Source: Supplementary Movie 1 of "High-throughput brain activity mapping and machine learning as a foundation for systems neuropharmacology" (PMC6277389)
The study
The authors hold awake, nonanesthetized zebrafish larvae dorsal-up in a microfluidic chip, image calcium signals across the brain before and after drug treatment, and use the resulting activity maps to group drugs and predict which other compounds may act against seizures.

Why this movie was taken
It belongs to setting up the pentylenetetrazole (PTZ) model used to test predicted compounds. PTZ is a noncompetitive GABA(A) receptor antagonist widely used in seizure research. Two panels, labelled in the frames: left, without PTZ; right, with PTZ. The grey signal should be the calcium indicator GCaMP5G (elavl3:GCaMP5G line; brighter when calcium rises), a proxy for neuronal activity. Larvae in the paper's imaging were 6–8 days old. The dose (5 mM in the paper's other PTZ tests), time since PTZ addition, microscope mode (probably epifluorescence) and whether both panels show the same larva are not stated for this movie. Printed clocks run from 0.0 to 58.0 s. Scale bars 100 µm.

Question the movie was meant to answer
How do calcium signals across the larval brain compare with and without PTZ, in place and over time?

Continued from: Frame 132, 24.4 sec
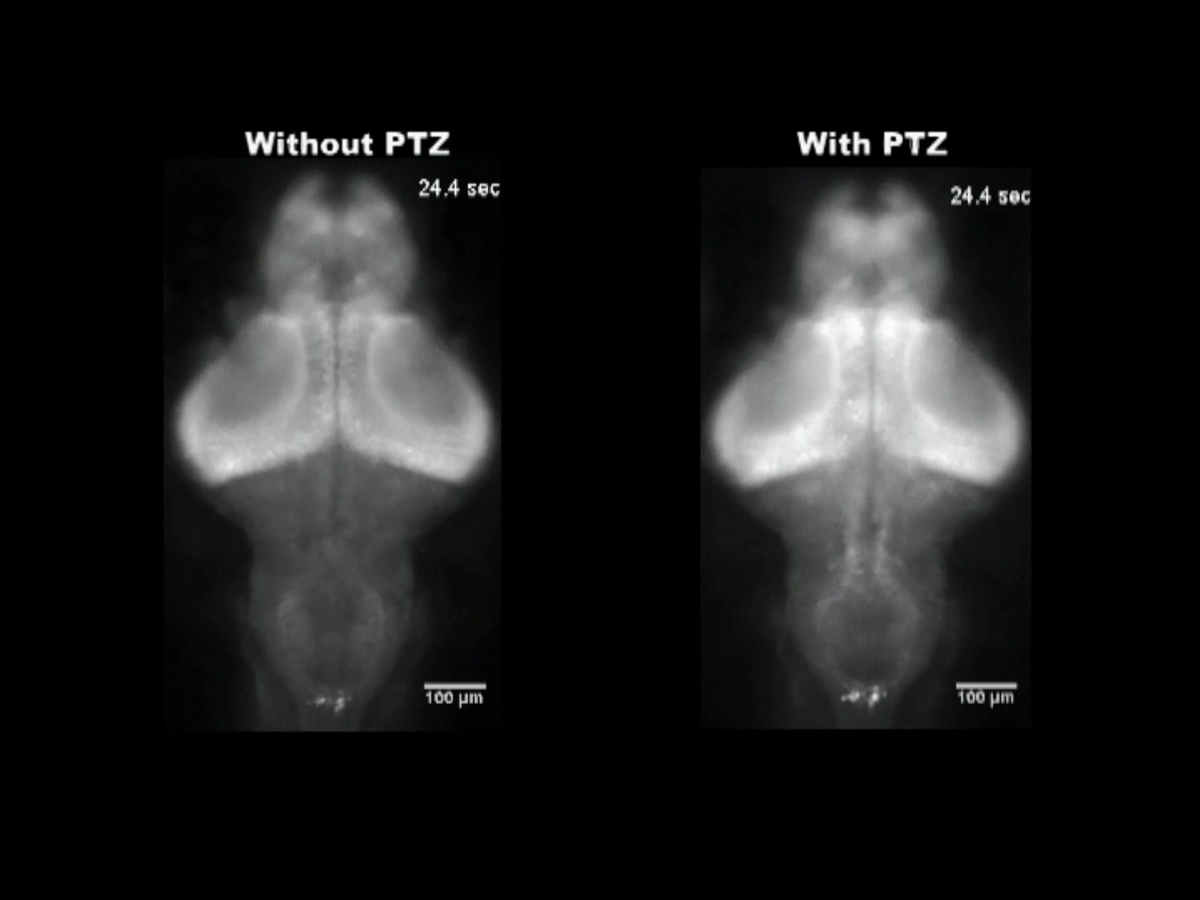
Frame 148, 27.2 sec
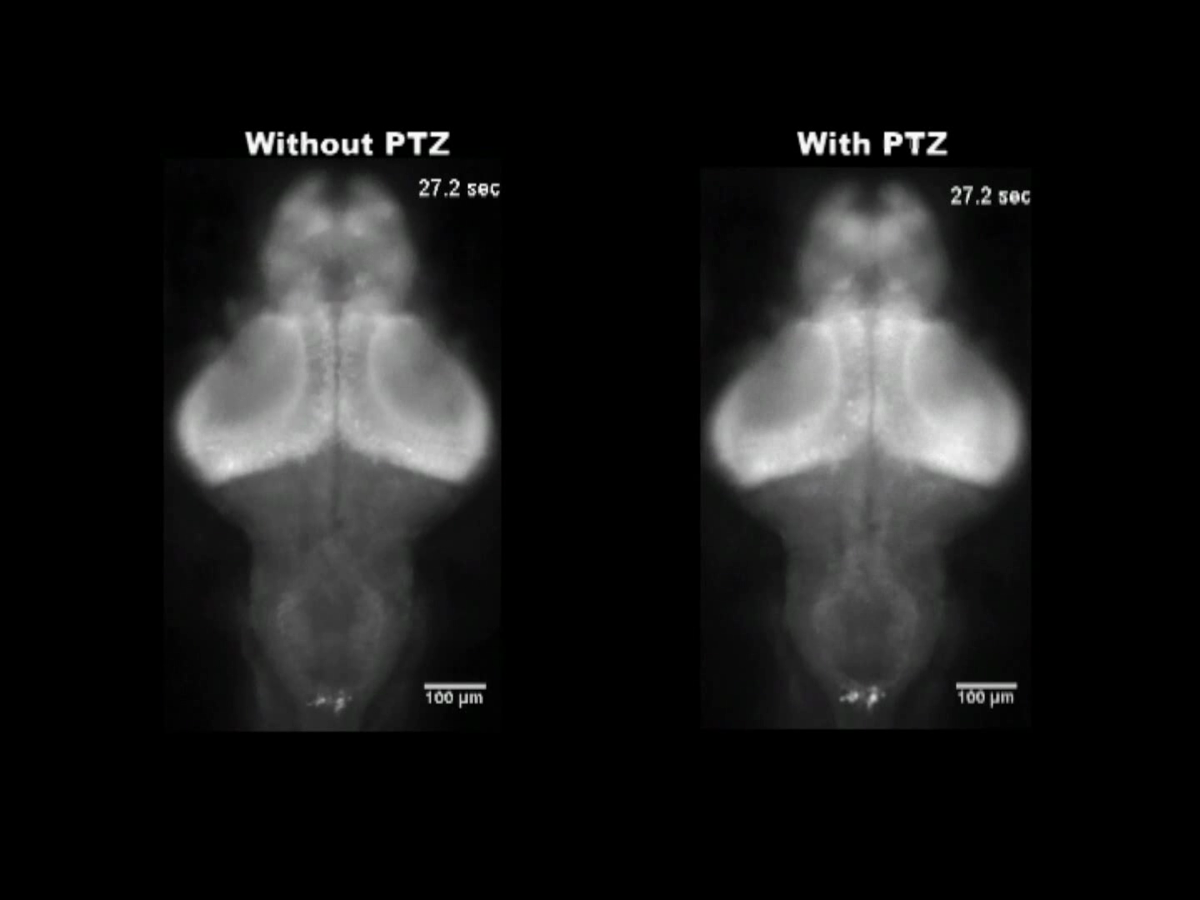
The PTZ brain finishes clearing its second discharge, then one tectal lobe re-excites locally before the other regions follow. Until 26.8 s GCaMP5G keeps falling in the tectal cell layers, and the hindbrain rows beside the midline fade almost to background, so their firing has probably stopped and calcium is being cleared. A faint haze in the front inner neuropil of one lobe appears around 25.2 s and weakens by 26.4 s, suggesting a brief, weak input that failed to spread.

Between 26.8 and 27.2 s, the posterior cell layer and adjoining neuropil of that same lobe brighten sharply. The opposite lobe and hindbrain do not, which argues for new local firing rather than leftover calcium or a lamp change. As after the first discharge, local excitability seems to recover before the wider network can be recruited, probably because disinhibited tectal neurons excite their neighbours while longer-range spread is still depressed. Whether this burst stays contained is open. The untreated brain stays steady.

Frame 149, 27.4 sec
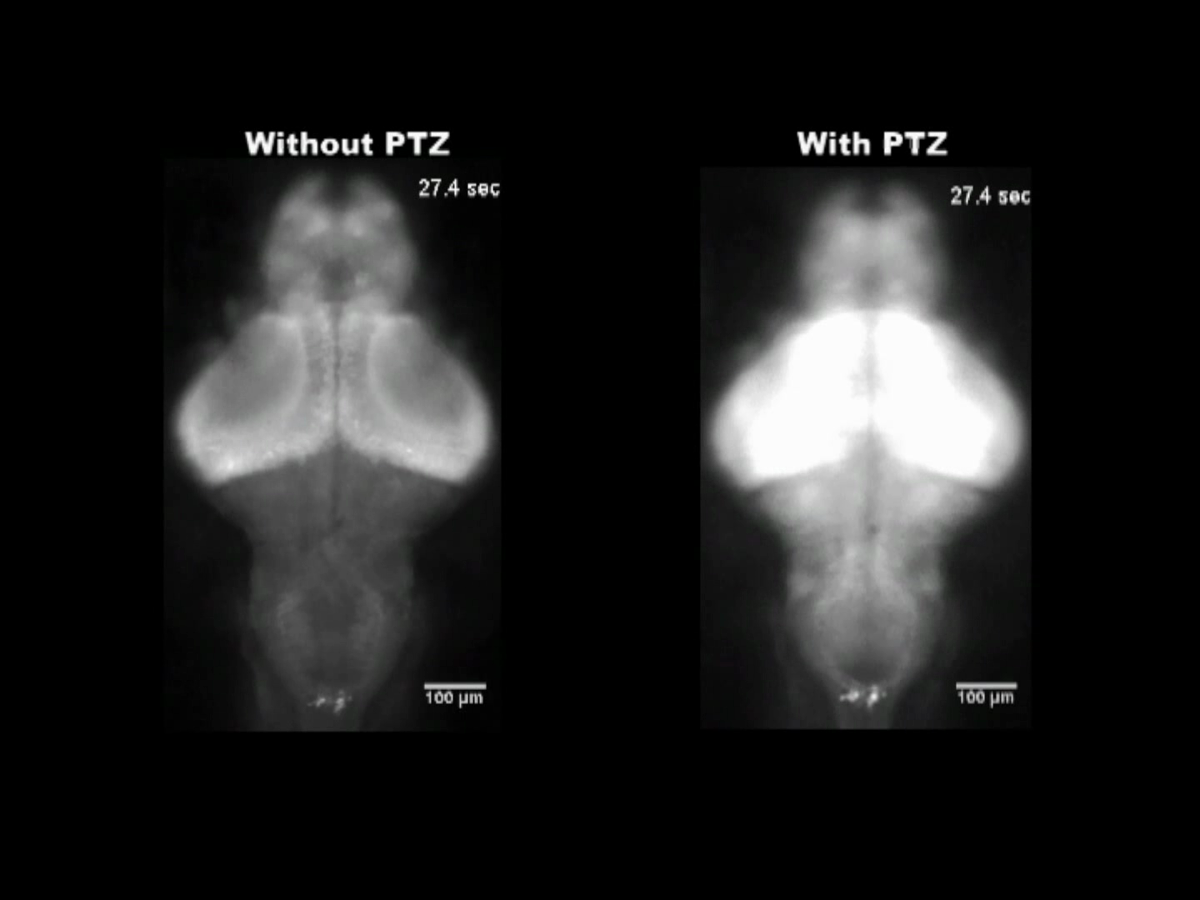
The one-sided tectal burst in the PTZ brain does not stay contained: within 0.2 s both lobes and the hindbrain join a third generalized discharge. GCaMP5G saturates most of both lobes except their outer margins. The paired cerebellar patches and midline strands return, with lateral medullary patches on both sides, and the telencephalon again rises less.

Because one lobe was already rising by 27.2 s, this discharge probably began there, though a hidden source driving that lobe first remains possible. Activity then reached regions several hundred micrometres away within 0.2 s, which fits axons and synapses, including commissural ones, but is far too fast for diffusing potassium. The earlier contrast now weakens: a one-sided start can generalize, so two-sided haze is not needed. A stronger burst or a more recovered network may decide the outcome.

Onsets are now about 14 s and then 10 s apart, too few to show acceleration. The untreated brain stays steady.

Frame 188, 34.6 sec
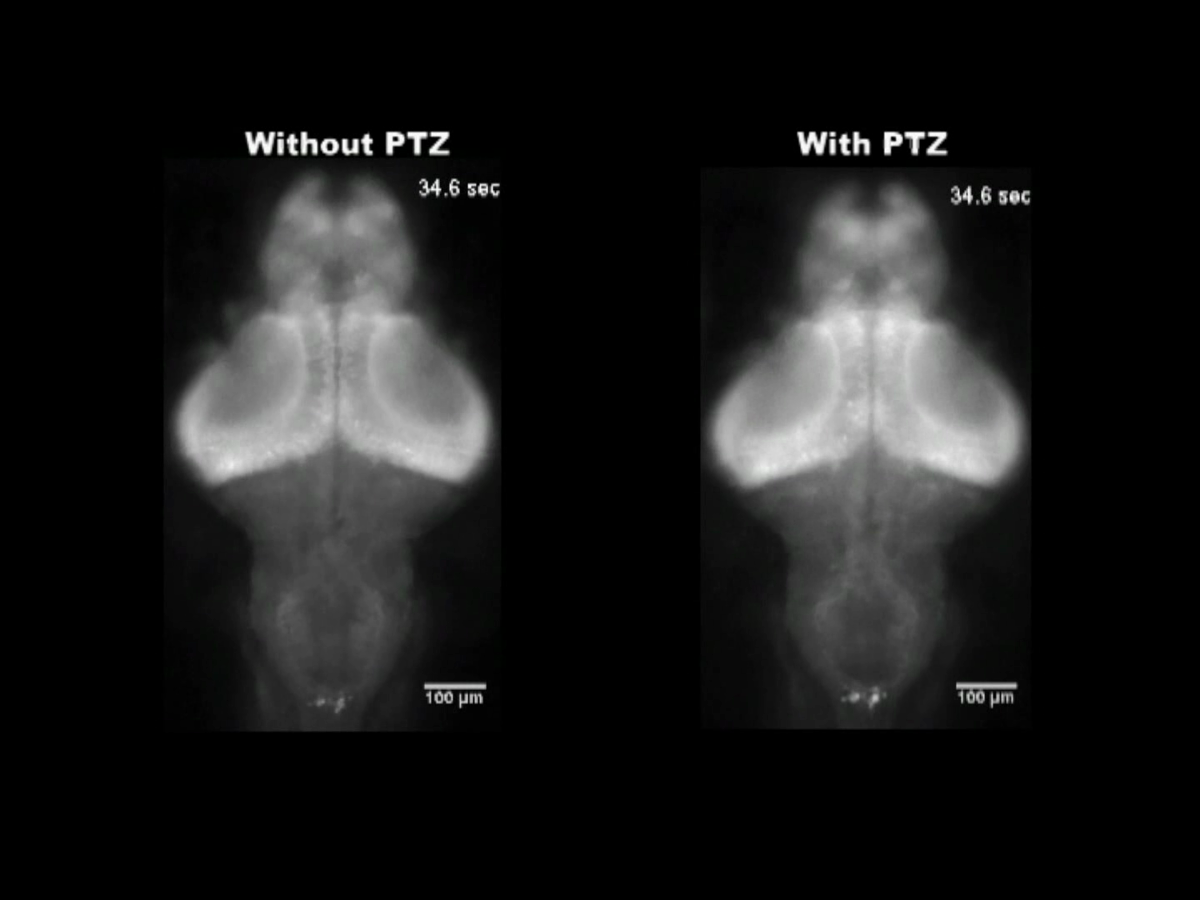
The PTZ brain terminates its third discharge over several seconds, again region by region. GCaMP5G first leaves saturation in the outer neuropil, while the tectal cell layers stay clipped to about 31.2 s. Somata may clear calcium more slowly than thin processes, though their higher starting brightness also keeps them clipped longer. At 29.6 s, 2.2 s after onset, the cerebellum and lateral medulla brighten again on both sides, to about 10 to 25% above their level just before. Because this rise is far stronger in the hindbrain than elsewhere, a second hindbrain volley is likely, as in the earlier discharges. A brief dimming at 29.4 s suggests the head also moved. The hindbrain then fades quickly, leaving a few cells beside the midline and one cerebellar patch visible longest.

By 32.4 s most tectal cells are below clipping, with the front inner tectum among the last to recover. The tectum leaves saturation sooner than in the second discharge, which fits less renewed tectal firing. Discharge length therefore varies although recruitment looks similar.

At 34.6 s the neuropil has lost most of its excess but is still somewhat raised, and no new focus is clear, so the network is probably still depressed. The untreated brain shows no comparable change.

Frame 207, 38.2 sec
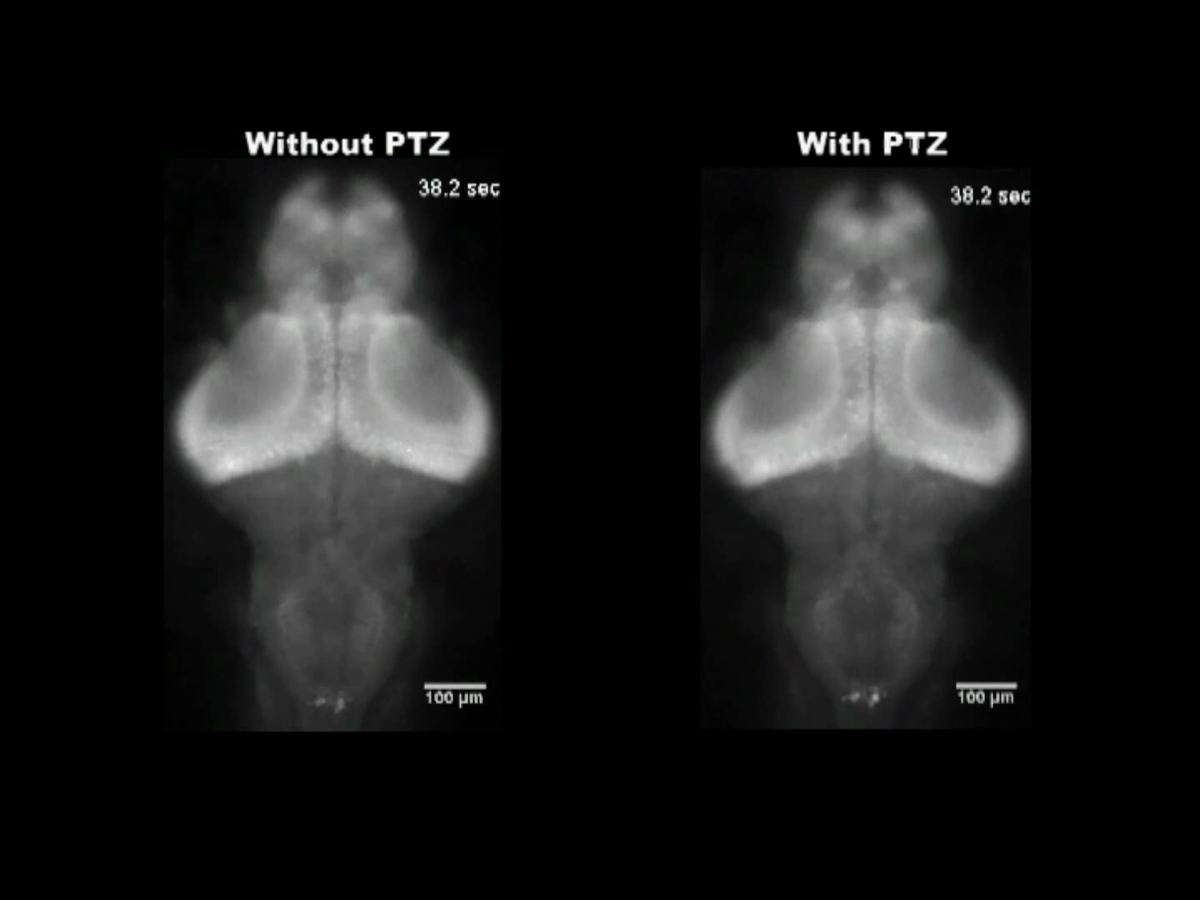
The PTZ brain spends these 3.6 s recovering, with only a hint of new tectal activity. GCaMP5G declines gradually in the tectal cell layers and front inner tectum, and the remaining signal beside the hindbrain midline fades. Late in the interval, from about 37.6 s, a small spot in one lobe's front inner neuropil reverses course and rises by about 4%, while the same region of the opposite lobe keeps falling. This may be weak local firing starting as depression lifts. By 38.2 s the overall pattern is otherwise close to that of the untreated brain, while the habenular spots and a few cells near the tectal midline persist, again fitting steady baseline signal. The slow tail suggests heavily loaded somata are still pumping out calcium, perhaps with some sparse firing.

The third discharge began 10.8 s ago, so the pause already slightly exceeds the previous onset interval of 10.4 s, which argues against steadily shortening intervals. Low calcium does not mean restored inhibition: after the earlier discharges, apparently quiet tectum re-excited, so synaptic depression or potassium currents may still be restraining a disinhibited network. The untreated brain shows no comparable change.

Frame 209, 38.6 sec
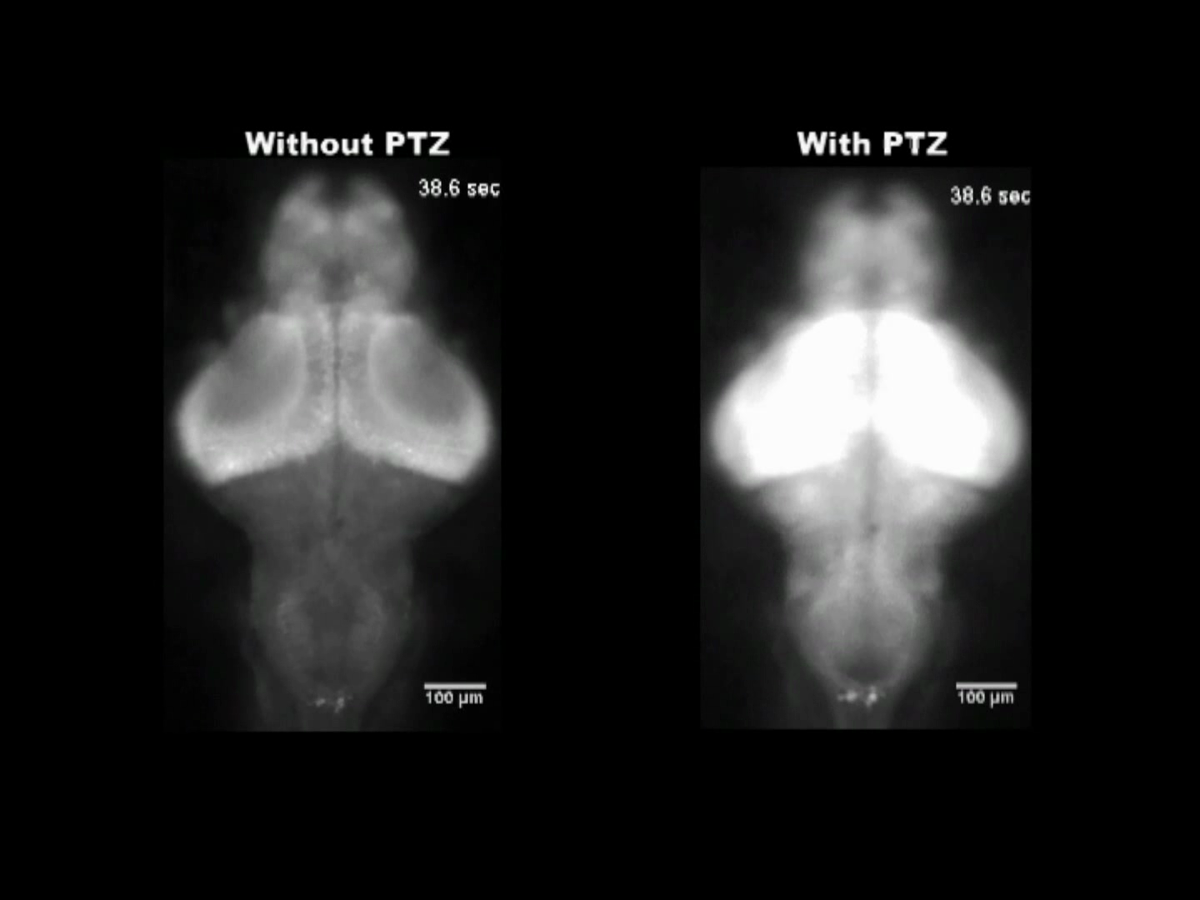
The PTZ brain fires a fourth generalized discharge, and this time a compact focus in one tectal lobe leads it. At 38.4 s GCaMP5G rises by about a third where that lobe's front inner neuropil meets its cell layer, the same spot that had begun to rise faintly, and by about a fifth in its posterior neuropil. The matching site in the opposite lobe and the cerebellum already rise by about 15%, too far from the focus to be explained by its glow alone, so spread has probably begun. By 38.6 s both lobes saturate except their outer margins, and the paired cerebellar patches and hindbrain strands return about as before.

The third discharge began visibly in the posterior part of a lobe, so no single tectal site seems to set it off. Probably any cluster of disinhibited tectal neurons can ignite the recovered network, although unseen input, for example from deeper pretectal cells, could drive the focus. Unlike the contained patch at 10.0 s, this one escaped within 0.2 s, perhaps because depression had worn off.

Onset intervals are now about 14, 10 and 11 s, showing no steady acceleration. The untreated brain stays steady.

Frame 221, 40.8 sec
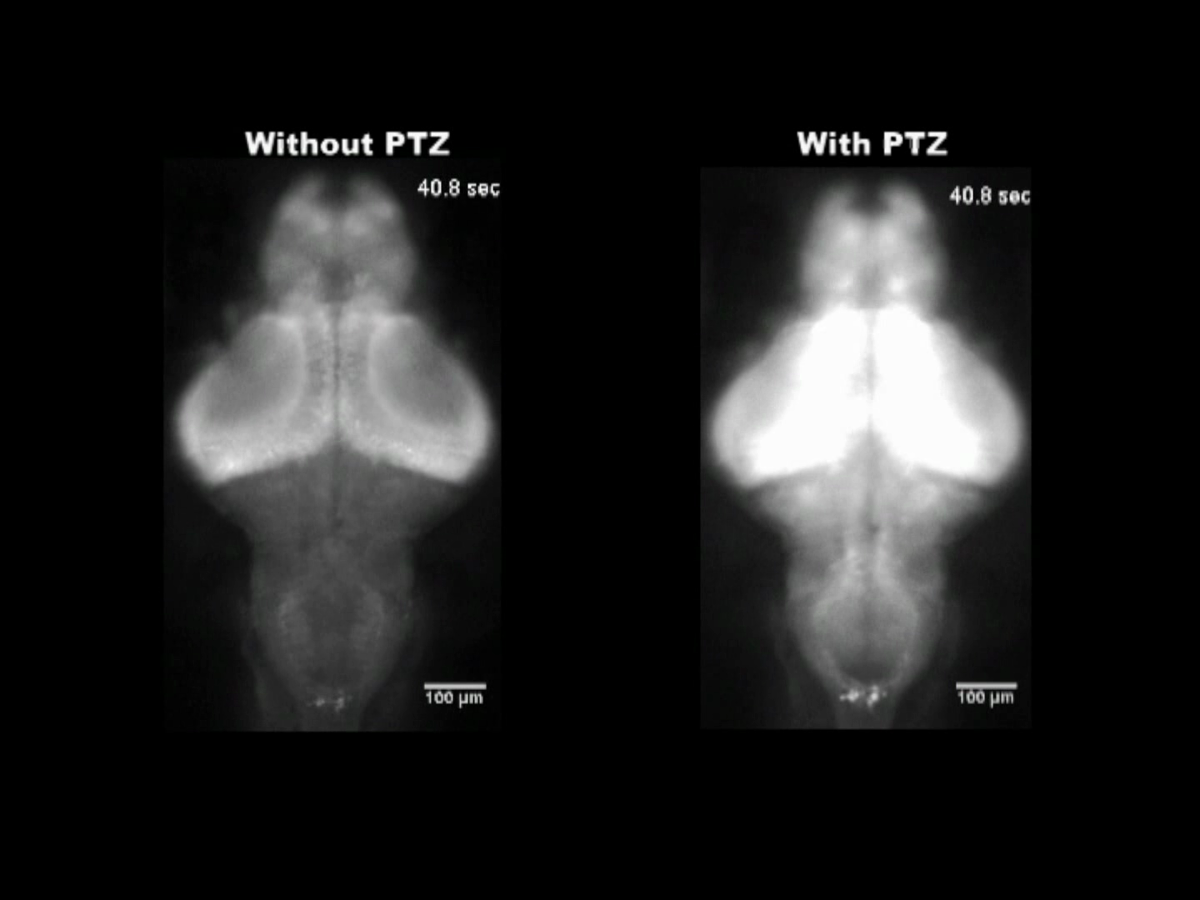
The PTZ brain sustains its fourth discharge in the inner tectum while the outer neuropil begins to recover. GCaMP5G falls below clipping along the outer neuropil of both lobes from about 39.2 s. The inner cell-body regions stay saturated, and the strip between the lobes fills in until about 39.8 s before clearing, so medial tectal activity may still have been building after onset. Glow or slight defocus could also fill that strip.

By 40.8 s the telencephalic patches and paired habenular spots stand out more strongly than at onset, even as the tectal excess shrinks. Scattered tectal light should fall with its source, so forebrain neurons are probably recruited too, perhaps more slowly than the tectum. This qualifies the earlier view of the habenular spots as steady baseline signal. The hindbrain rows beside the midline also sharpen, however, so a focus shift could contribute. The untreated brain stays steady.

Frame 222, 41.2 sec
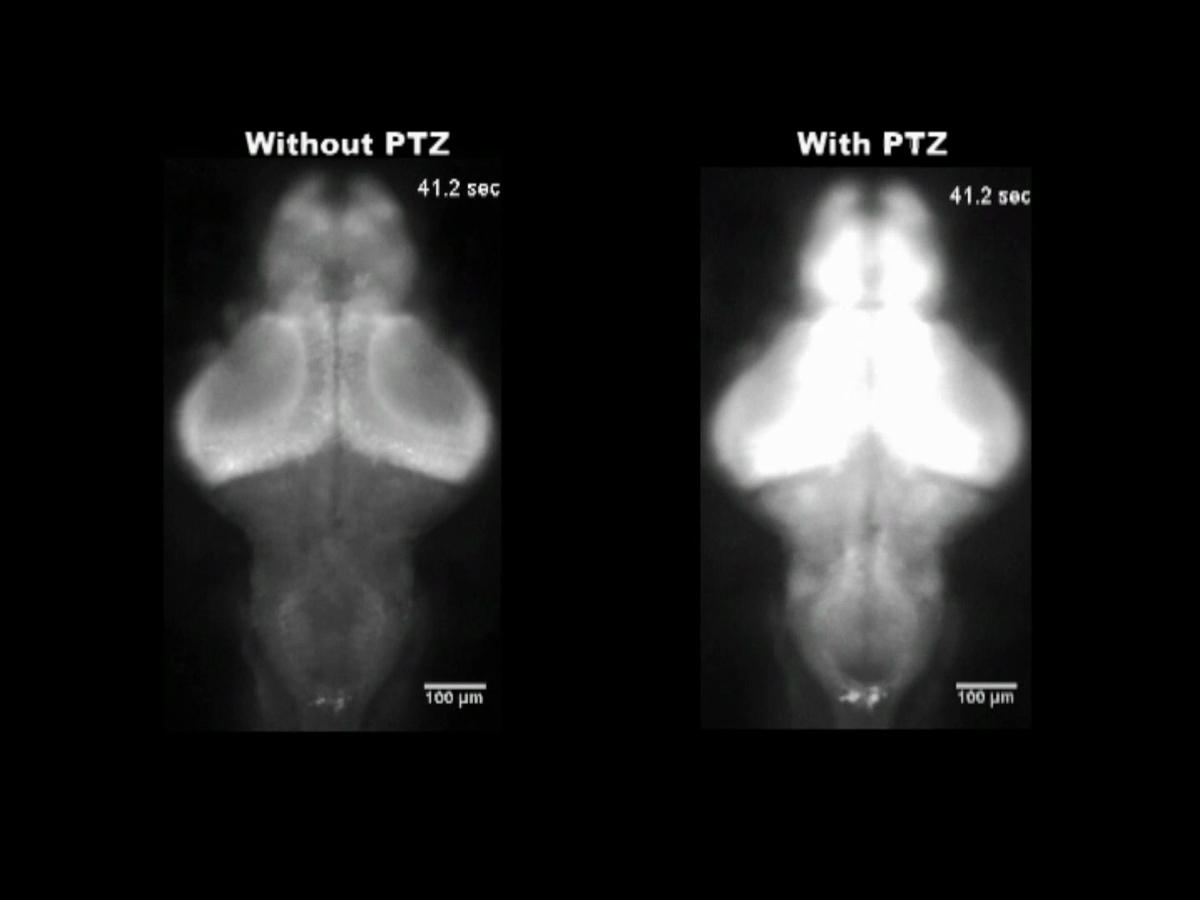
The PTZ brain's fourth discharge now takes over the forebrain, about 2.6 s after it generalized through the tectum. Within 0.4 s GCaMP5G saturates the inner and posterior telencephalon on both sides and engulfs the habenular spots, while the front of the forebrain rises less. Scattered tectal light or a focus shift cannot readily explain this, because the outer tectal neuropil barely changes. The forebrain, whose smaller rises in earlier discharges were ambiguous, is therefore clearly recruited here.

The delay is far longer than conduction along axons, so the telencephalon probably has its own disinhibited circuits that must cross a threshold. Sustained excitation relayed through the thalamus or other deep regions could have pushed them over, although an independent forebrain start is possible. The front and midline tectum fill in again, and the cerebellum and lateral medulla brighten slightly, suggesting that renewed firing also reaches regions already active. The untreated brain stays steady.

